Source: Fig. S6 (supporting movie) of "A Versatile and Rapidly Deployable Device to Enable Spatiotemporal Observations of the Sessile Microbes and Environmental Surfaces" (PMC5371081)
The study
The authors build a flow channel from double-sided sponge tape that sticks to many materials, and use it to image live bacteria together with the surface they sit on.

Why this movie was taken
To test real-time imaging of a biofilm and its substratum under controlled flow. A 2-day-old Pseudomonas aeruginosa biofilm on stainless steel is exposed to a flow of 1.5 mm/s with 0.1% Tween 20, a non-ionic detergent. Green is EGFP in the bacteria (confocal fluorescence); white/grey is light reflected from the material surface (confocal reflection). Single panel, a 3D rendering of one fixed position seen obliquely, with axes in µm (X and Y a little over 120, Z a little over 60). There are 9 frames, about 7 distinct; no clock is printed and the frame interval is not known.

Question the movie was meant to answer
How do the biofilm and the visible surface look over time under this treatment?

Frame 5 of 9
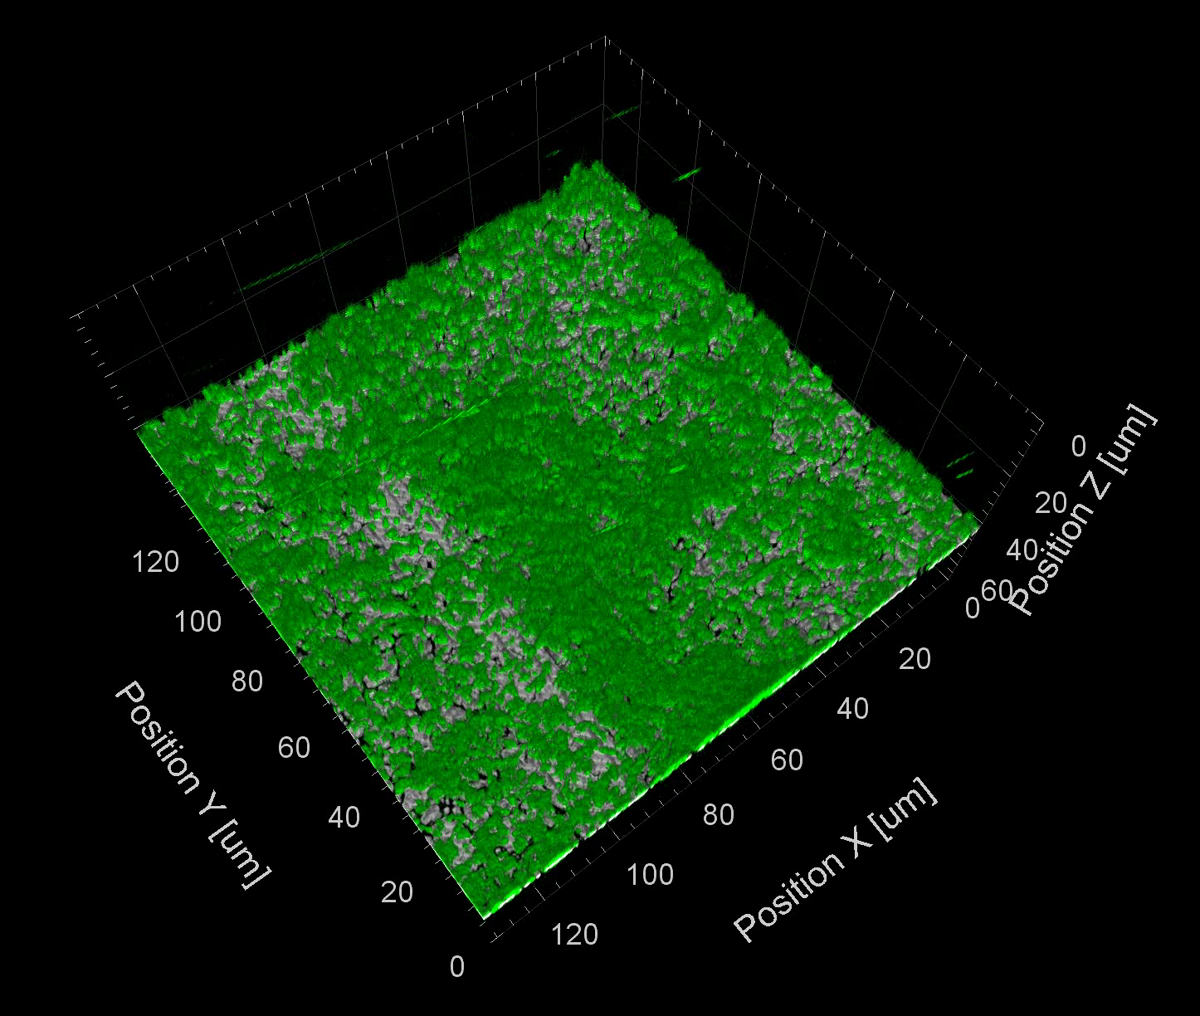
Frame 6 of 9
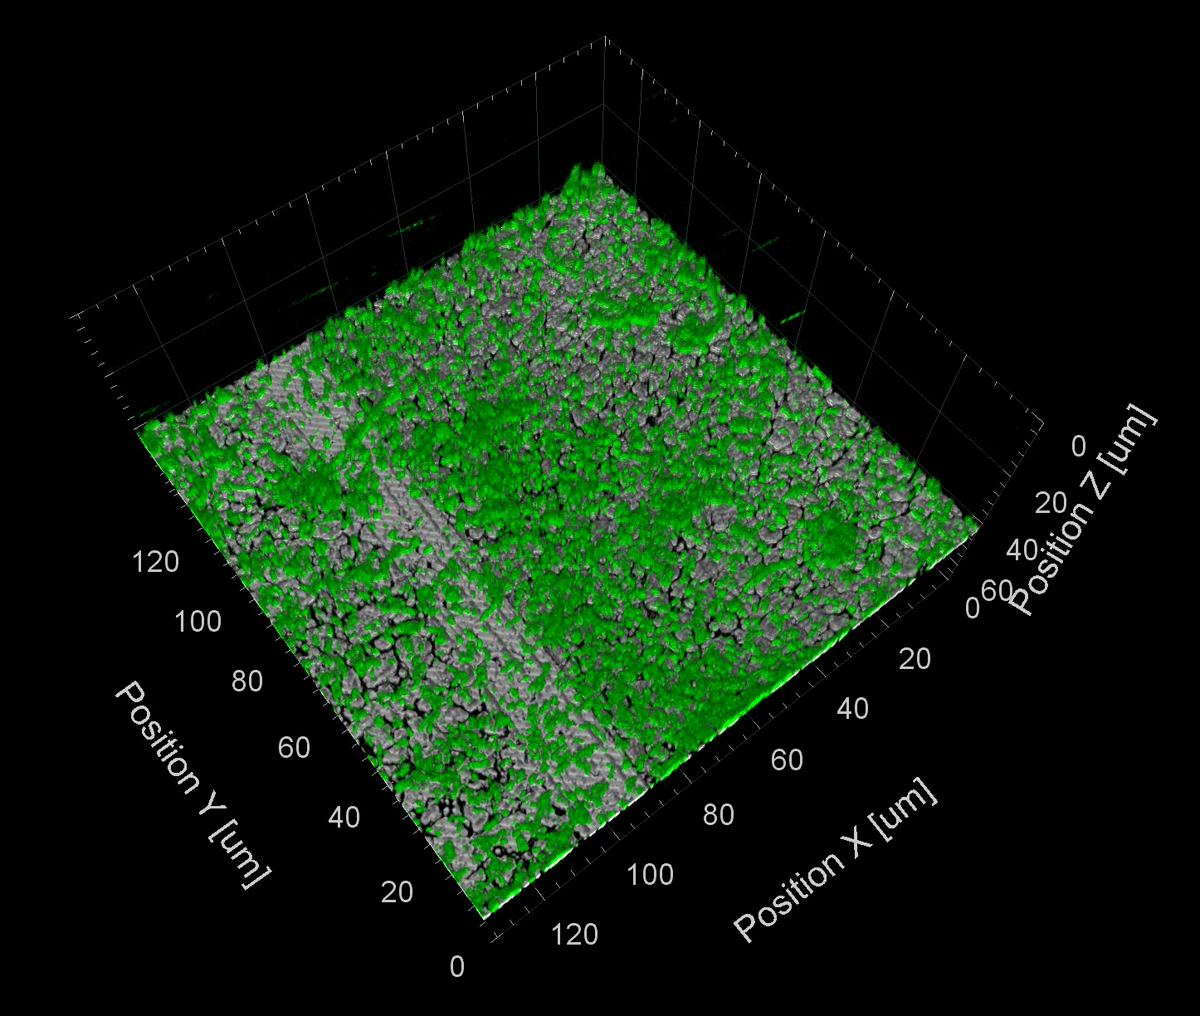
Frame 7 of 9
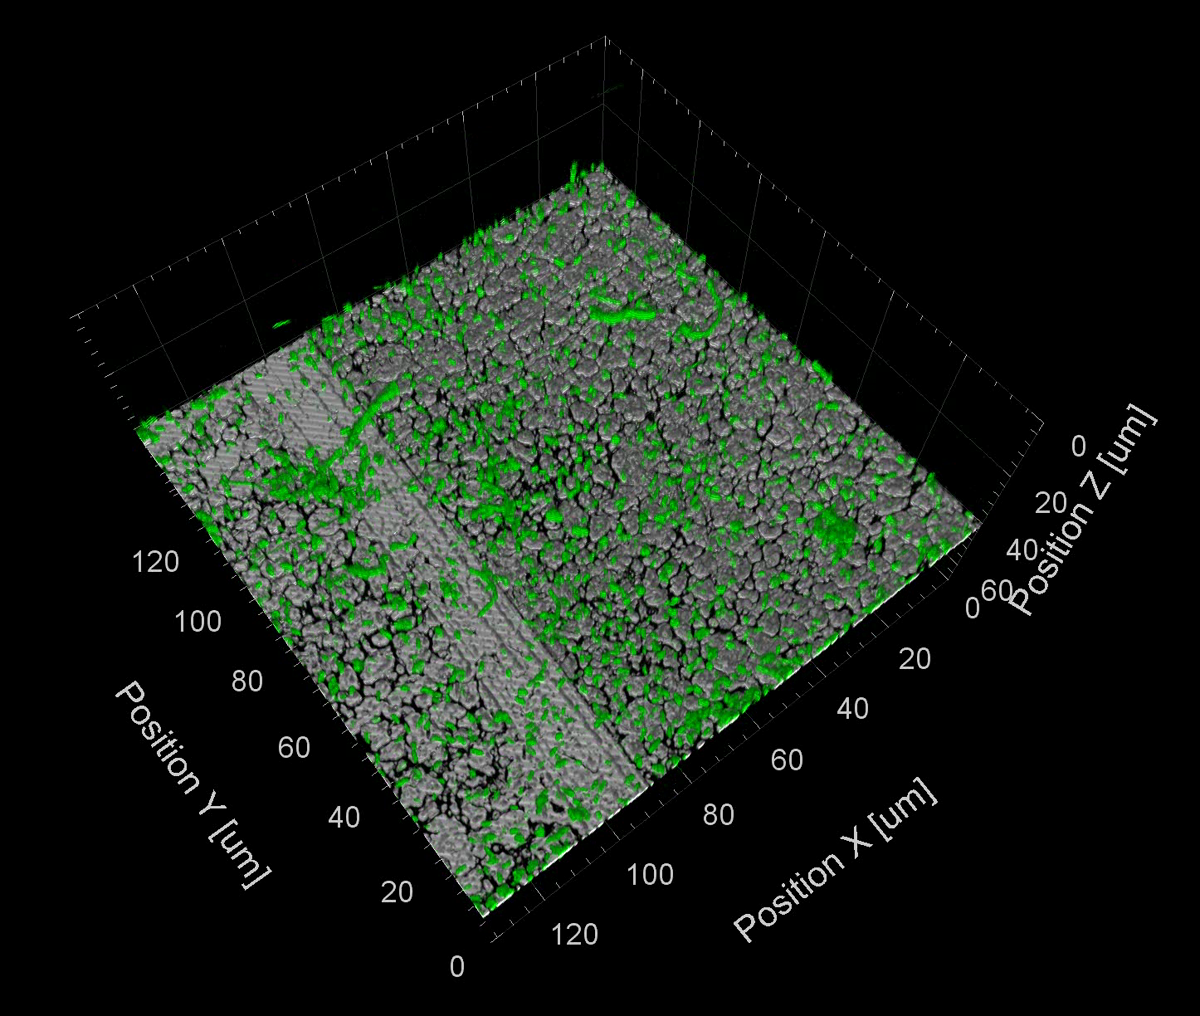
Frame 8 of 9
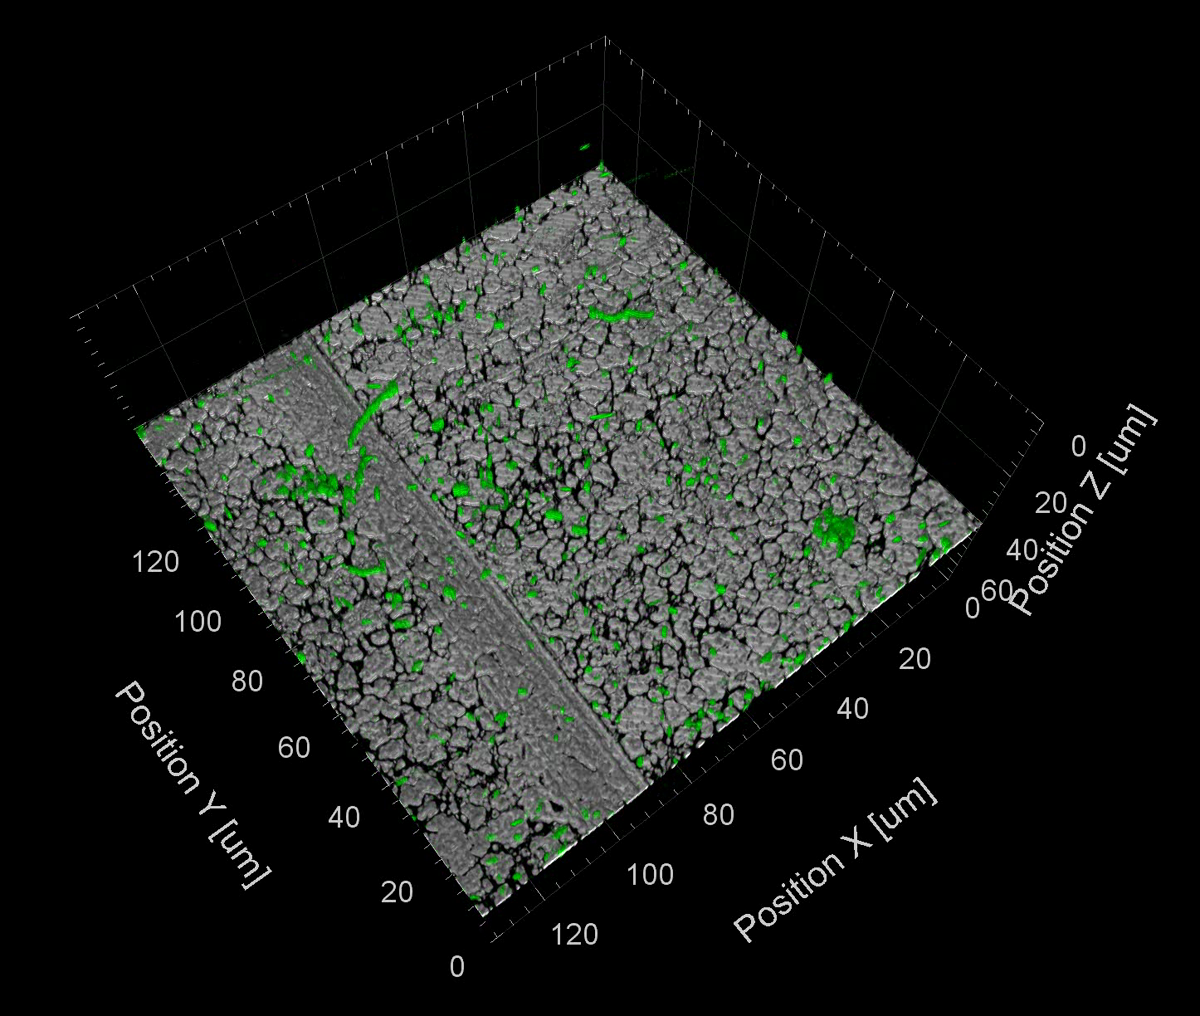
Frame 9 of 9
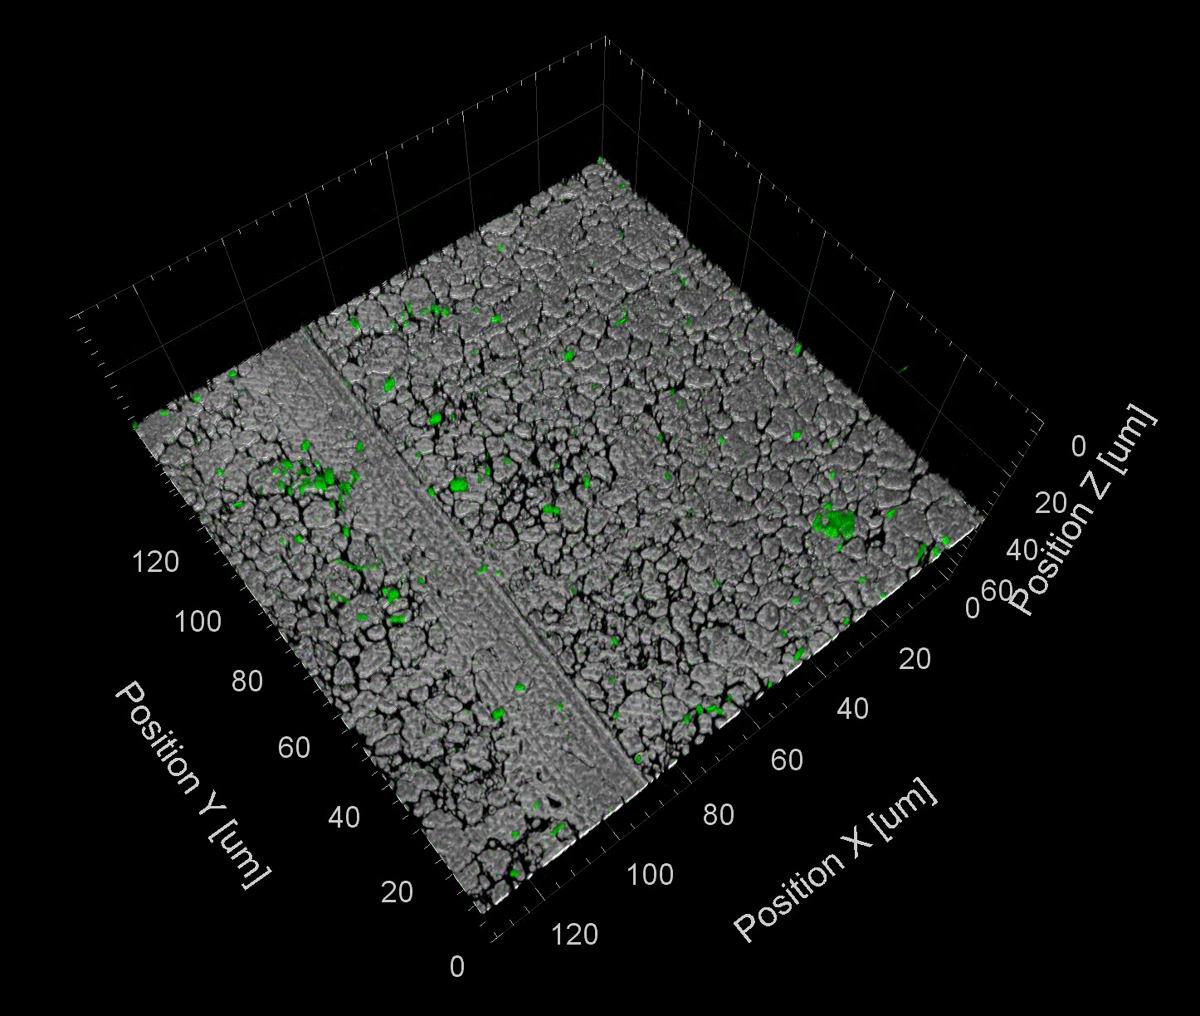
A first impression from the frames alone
Late loss looks like a roughly constant fraction per frame, with no clear resistant plateau. Seen: estimated cover runs about 65, 28, 9 and 3%, so a little under half and then about a third remains at each step. If frames were equally spaced, this would resemble first-order detachment from a fairly uniform population. A strongly bound subpopulation should instead make the curve flatten. This weakens the notes' reading that the last cells are unusually firmly held: they may simply be those not yet removed. The frame interval is unknown and cover is not a cell count.

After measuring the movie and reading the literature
Last bacteria wash off steadily; uniformity unproven
In one field of steel washed with detergent, the last bacteria were lost by a similar fraction in the final two frame steps, but four frames cannot show whether they were all equally easy to remove, and two dense spots lingered.

First, what could not be tested. There is no replicate, no flow-only or detergent-only control, no cell count or volume, and no frame after 9. The only other movie has no treatment.

The movie shows a two-day Pseudomonas aeruginosa lawn being stripped from steel. The first reader saw late cover fall by a similar factor per frame and inferred a fairly uniform population with no firmly held remnant.

The numbers are right. On the rectified floor, cover in frames 6-9 is 67.5, 29.7, 9.2 and 3.2%. Two of three steps agree; the first is slower. Cells are lost rather than exchanged: 5 of 110 objects in frame 9 were new.

No plateau is visible, but a held remainder of up to half the frame-9 cover would fit. So the reader is right that the movie does not show firmly held last cells, and it does not exclude them either.

Uniformity is undecided. Two dense sites, 2.5% of the area, keep about 66-75% of their cover per frame and hold about 30% of the final cover, while the rest keeps 38, 28 and 28%. I first found them in frame 9, however. Chosen blind from frame 7, only 2 of 12 dense regions keep over half, another large one almost vanishes, and a size-matched random-removal null gives P 0.03 to 0.12. Dense regions chosen in frame 6 mostly disappear. Aggregation as a general protection is therefore not shown. Away from the clumps, survival of cell-sized objects looks spatially random, although one of five thresholds shows weak persistence of local differences. Why the two sites linger, by thickness or attachment, is untested.

The paper gives what the reader lacked: a 7.5 min interval and biomass of 14.7, 6.3, 1.2 and 0.1 um3/um2 at 15-60 min. These retain 43, 19 and 8% per quarter hour, so removal accelerates; first-order loss can describe at most the last thin layer. The panels do not align evenly with the frames (60 min is frame 8, 45 min closest to frame 5), so equal spacing is stated but not secure. The authors claim only a monotonic decrease.

First-order detachment with an optional residual is already a standard model; the nearest paper opened, on S. aureus, uses it and warns about sparse points. What remains new is only this organism, detergent and surface.

Verdict: observation confirmed in one field; the no-plateau reading fits but is weakly tested; uniformity is unproven. Interest is low. Original stacks with times, counted by cell and volume and continued beyond frame 9, would decide it.

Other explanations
1. Uniform first-order population (the reader's). For: last two ratios agree; no neighbourhood effect. Against: two sites linger, 6-7 differs. About 0.25 as literally true.
2. Two classes, scattered cells and slow dense sites. For: the two sites keep 0.66-0.75 against 0.28-0.38. Against: 2 of 12 frame-7 dense regions persist, a third large one is lost, selection null P 0.03-0.12. About 0.35.
3. Thickness: dense sites keep cover until their last layer goes. For: biomass fell from 14.7 to 6.3 while cover was nearly full. Against: not every dense site lingers. No volume data; about 0.4 as the cause of lingering.
4. A stable plateau after frame 9. For: offset up to half allowed. Against: the two sites still shrink, 88 to 29%. About 0.15.
5. Unequal time steps making the ratios look constant. For: panels do not align evenly with frames. Against: stated 7.5 min step. About 0.2.
6. Bleaching or rendering threshold. Against: stable object brightness. Below 0.1.
Rivals 2, 3 and 5 can hold together, so these do not sum to one.

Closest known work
NEAREST: PMC12844980 (opened), S. aureus coverage under flow. Same: says detachment is well described by first-order kinetics, fits exponential plus residual plateau, and warns that too few points leave the residual unidentifiable. Differs: species, spontaneous exodus, no detergent or steel. What is left as new: only the application to Tween 20-treated P. aeruginosa on steel, from two ratios.
PMC12802323 (opened): P. aeruginosa cells in flow form two subpopulations with different departure, by flagellum position. Differs: newly arrived cells, no biofilm or detergent.
PMC11930599 (opened): P. aeruginosa under stepped shear; 25.7 +/- 11.9% remain on silica at the highest stress. Differs: no surfactant, not a time course at fixed stress.
PMC2642725 (opened): N. meningitidis microcolonies resist shear on host cells, but detach progressively on glass leaving a monolayer. Clump behaviour differs by surface.
PMC5658628 (opened): staphylococci sheared off steel fail cohesively. PMC7949062 (opened): endpoint dispersal assay of P. aeruginosa.
PMC5371081 (source, opened): biomass only.

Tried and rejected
My first report said compact clumps are a much slower class and that uniformity was wrong. Narrowed: the three squares were two sites, chosen from the last frame. Blind selection from frame 7 gives 2 of 12 dense regions keeping over half (threshold 0.16, density 0.7; 3 of 22 at threshold 0.10; 1 of 9 at 0.24), or at density 0.85 4 of 13, 3 of 10, 2 of 3, some of these tiny. Selection null for best three squares P 0.02 and 0.053 (0.10 and 0.16; the 0.24 output was cut off), for best two P 0.03, 0.07, 0.12.
Blind selection from frame 6: median kept 0.0 in 47-58 regions; 0 or 1 kept over half.
Unrectified green counts are threshold dependent and include streaks outside the floor. Object survival 6-to-7 is at or below chance because the lawn is connected; not used. Larger objects survive more, but the overlap rule favours them, and long filaments were lost from frame 8 to 9.
Correlated retention of windows (r 0.32-0.51, overlapping) fell to -0.06 to 0.10 in separate tiles without clumps at four of five thresholds; at the strictest it was 0.21, P 0.019, against uniformity.
Pairing panels 15/30/45/60 min with frames 2/4/6/8 was rejected. Ten searches found no constant-fraction report for Tween 20 removal.

